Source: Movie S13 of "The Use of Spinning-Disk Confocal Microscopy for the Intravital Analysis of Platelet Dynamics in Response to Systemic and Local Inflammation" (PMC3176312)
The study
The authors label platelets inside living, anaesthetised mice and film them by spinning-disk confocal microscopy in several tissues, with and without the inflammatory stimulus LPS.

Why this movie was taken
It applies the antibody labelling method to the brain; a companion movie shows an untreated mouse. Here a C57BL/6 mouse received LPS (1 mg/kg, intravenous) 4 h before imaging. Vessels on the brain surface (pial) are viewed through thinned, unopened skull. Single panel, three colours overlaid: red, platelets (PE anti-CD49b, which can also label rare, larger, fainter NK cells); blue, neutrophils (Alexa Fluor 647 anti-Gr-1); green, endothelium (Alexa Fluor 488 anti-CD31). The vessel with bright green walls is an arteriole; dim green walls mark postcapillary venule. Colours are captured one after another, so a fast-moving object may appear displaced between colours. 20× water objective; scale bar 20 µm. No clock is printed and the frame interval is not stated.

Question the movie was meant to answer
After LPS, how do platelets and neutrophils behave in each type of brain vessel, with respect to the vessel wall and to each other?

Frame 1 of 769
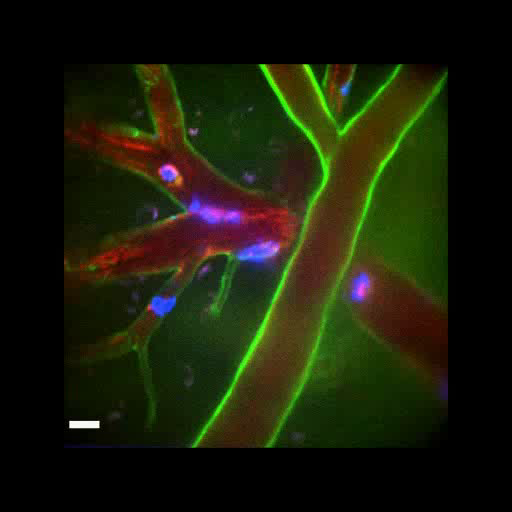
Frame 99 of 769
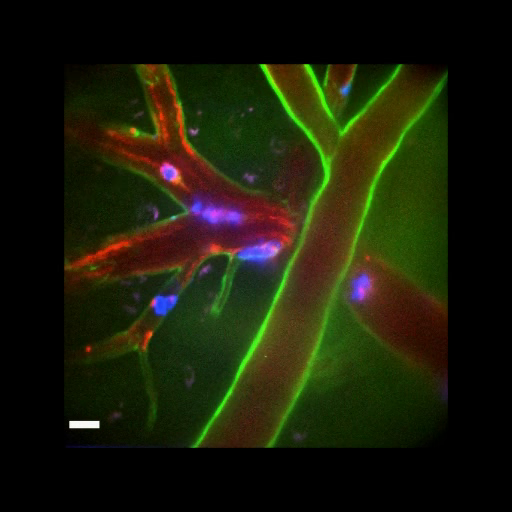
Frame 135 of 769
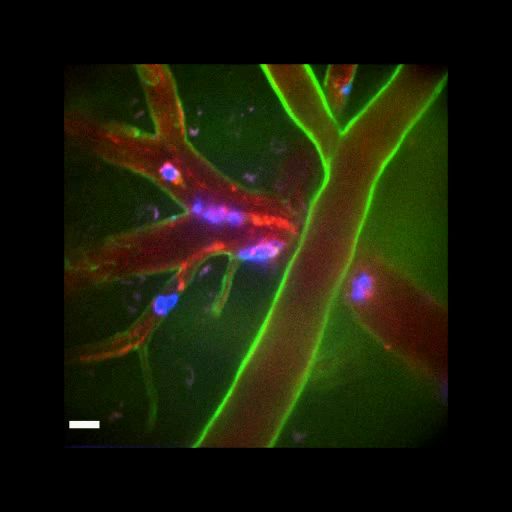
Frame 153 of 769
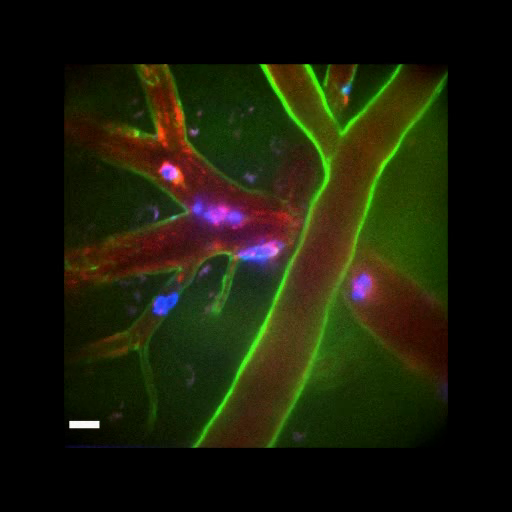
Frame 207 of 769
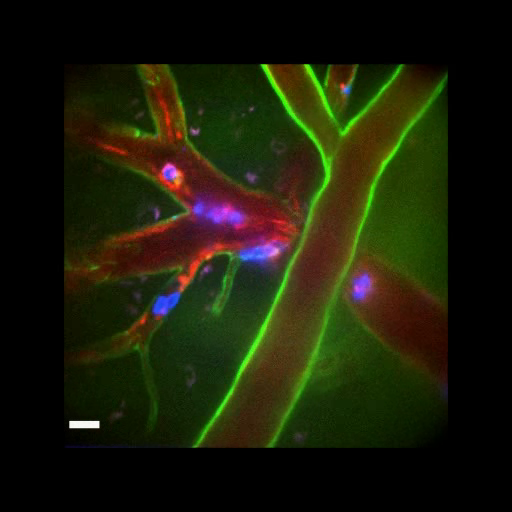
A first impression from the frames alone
The neutrophil's trailing CD49b signal starts as one tapered, CD31-overlapping tail and later becomes separate beads. From about frames 1 to 176 the upper neutrophil carries a pointed, comet-like tail in which CD49b and CD31 signals overlap. By about 219-285 it appears as several round, platelet-sized bodies, and by 315 little remains. Colours are captured sequentially, so CD31-CD49b overlap suggests the structure stayed still between captures. A stretched platelet, platelet membrane strands pulled out by flow, or a luminal neutrophil rear (uropod) carrying platelets could each explain a tapered tail that turns into beads. The notes treat it as a platelet cluster throughout and do not discuss the early shape or the CD31 signal. In other inflamed venules, arrested neutrophils are known to hold activated platelets on a PSGL-1-rich luminal protrusion.

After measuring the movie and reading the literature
One stuck neutrophil with a CD31-rich tail
In one movie of a brain venule in an LPS-treated mouse, one stuck white blood cell carries a lasting CD31-bright patch and, for a limited stretch, a thin CD31-rich tail, while platelets come and go around it as separate beads; the tail does not turn into the beads, and what the tail is made of cannot be told.

What the tail is made of cannot be settled here: there is no z-stack, PSGL-1 or membrane label, and the one test available, Gr-1 in the tail, was inconclusive. Everything below concerns one neutrophil in one movie.

The cell is arrested in the upper tributary of a brain venule four hours after LPS. The first reader saw one tapered, CD31-overlapping tail that became beads. A tail and beads are both there, but one does not turn into the other.

After drift correction the early images show mainly a short CD31-rich wedge. A narrow stalk is above the late-movie background in 26 of 26 images at frames 77-227, some only just, and in 3 of 12 earlier and 2 of 18 later images. It reaches at most about 12 µm beyond the Gr-1 edge. Platelet-sized bodies sit beside it well before it goes. It fades over about three images after frame 227, around the time a platelet mass is present, while the wall nearby stays sharp. My length measure also rises when beads are there later, so the images carry this distinction.

The tail's green is not simply red bleed-through. Its median green/red is 0.61, against 0.17-0.35 in 6 of 7 stationary beads; the seventh, touching the CD31 patch, is 0.47, and the tail's spread, 0.34-0.84, overlaps these. The cell's brightest green stays on one face in 8 of 8 time blocks, although red is high there too and all Gr-1 objects show some green. The paper's separated channels show a bright CD31 patch between the CD49b bodies.

My reading, about 50%, is a CD31-rich neutrophil rear drawn out along the vessel, on which platelets dock and leave. CD31 is known to gather at the uropod of migrating neutrophils, and platelets have been proposed to bind a luminal uropod. The main rival, about 30%, is a strand from a stuck platelet: platelets carry CD31, and the tail carries CD49b. A tether from rolling fits less well, since the cell is arrested. Flow direction is inferred from vessel layout.

The tail was seen on 1 of 5 large Gr-1 objects in this movie and in 0 of 3 other movies, of which only S15 could test it.

The paper arrows this cell's platelets and describes aggregates sloughing off, without mentioning the patch or tail. It is a modest new case of known behaviour.

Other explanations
1. Platelet membrane strand or stretched platelet from a platelet stuck at the rear: about 30%. For: CD49b in the tail; platelet-bright material lies along it at frames 71 and 95; one bead reaches 0.47. Against: more green per red than 6 of 7 beads, though bleached or shed CD49b could explain that.
2. Membrane tether or ENDS left from rolling: about 10%. For: 2-30 µm tethers form behind rolling neutrophils (PMC4928115 abstract). Against: the cell is arrested throughout and the tail points the presumed downstream way.
3. Endothelial junction or wall in another plane: about 5%. Against: it appears and goes while the adjacent wall stays in focus.
4. Bleed-through or beads blurred by focus: about 5%. Against: stationary-bead ratios, steady focus, tail and beads together.

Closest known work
Nearest opened: PMC10431918 (passages), CD31 concentrated at the uropod of migrating neutrophils, with elongated tails during extravasation. Left as new: a CD31-bright rear and tail on one arrested neutrophil in a brain venule, with platelets around it.
PMC3176312 (source, opened): same cell and its platelets; no mention of the patch or tail.
PMC5116072 (opened, passages): proposes that platelets bind the neutrophil uropod, a PSGL-1-rich domain protruding into the lumen; lung, no CD31.
PMC8230032 (opened, passages): tethers and ENDS of rolling neutrophils.
PMC4928115 and PMC10897202: abstracts only.
PMC4280847: tried, not in the open collection; what it holds is recalled, not tested.

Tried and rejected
One tail fragmenting into beads: rejected, both coexist. Focus change at the loss: not seen. PE bleed-through as the whole cause: unlikely. Gr-1 as proof of neutrophil origin: inconclusive. Tip length as a stalk-specific measure: weak, since beads also raise it at 281-293. Not used: low-blue pixel count in a check (included vessel wall), misplaced capillary ROI in a check, colour fit in a check (included the scale bar). Checks failed with errors.

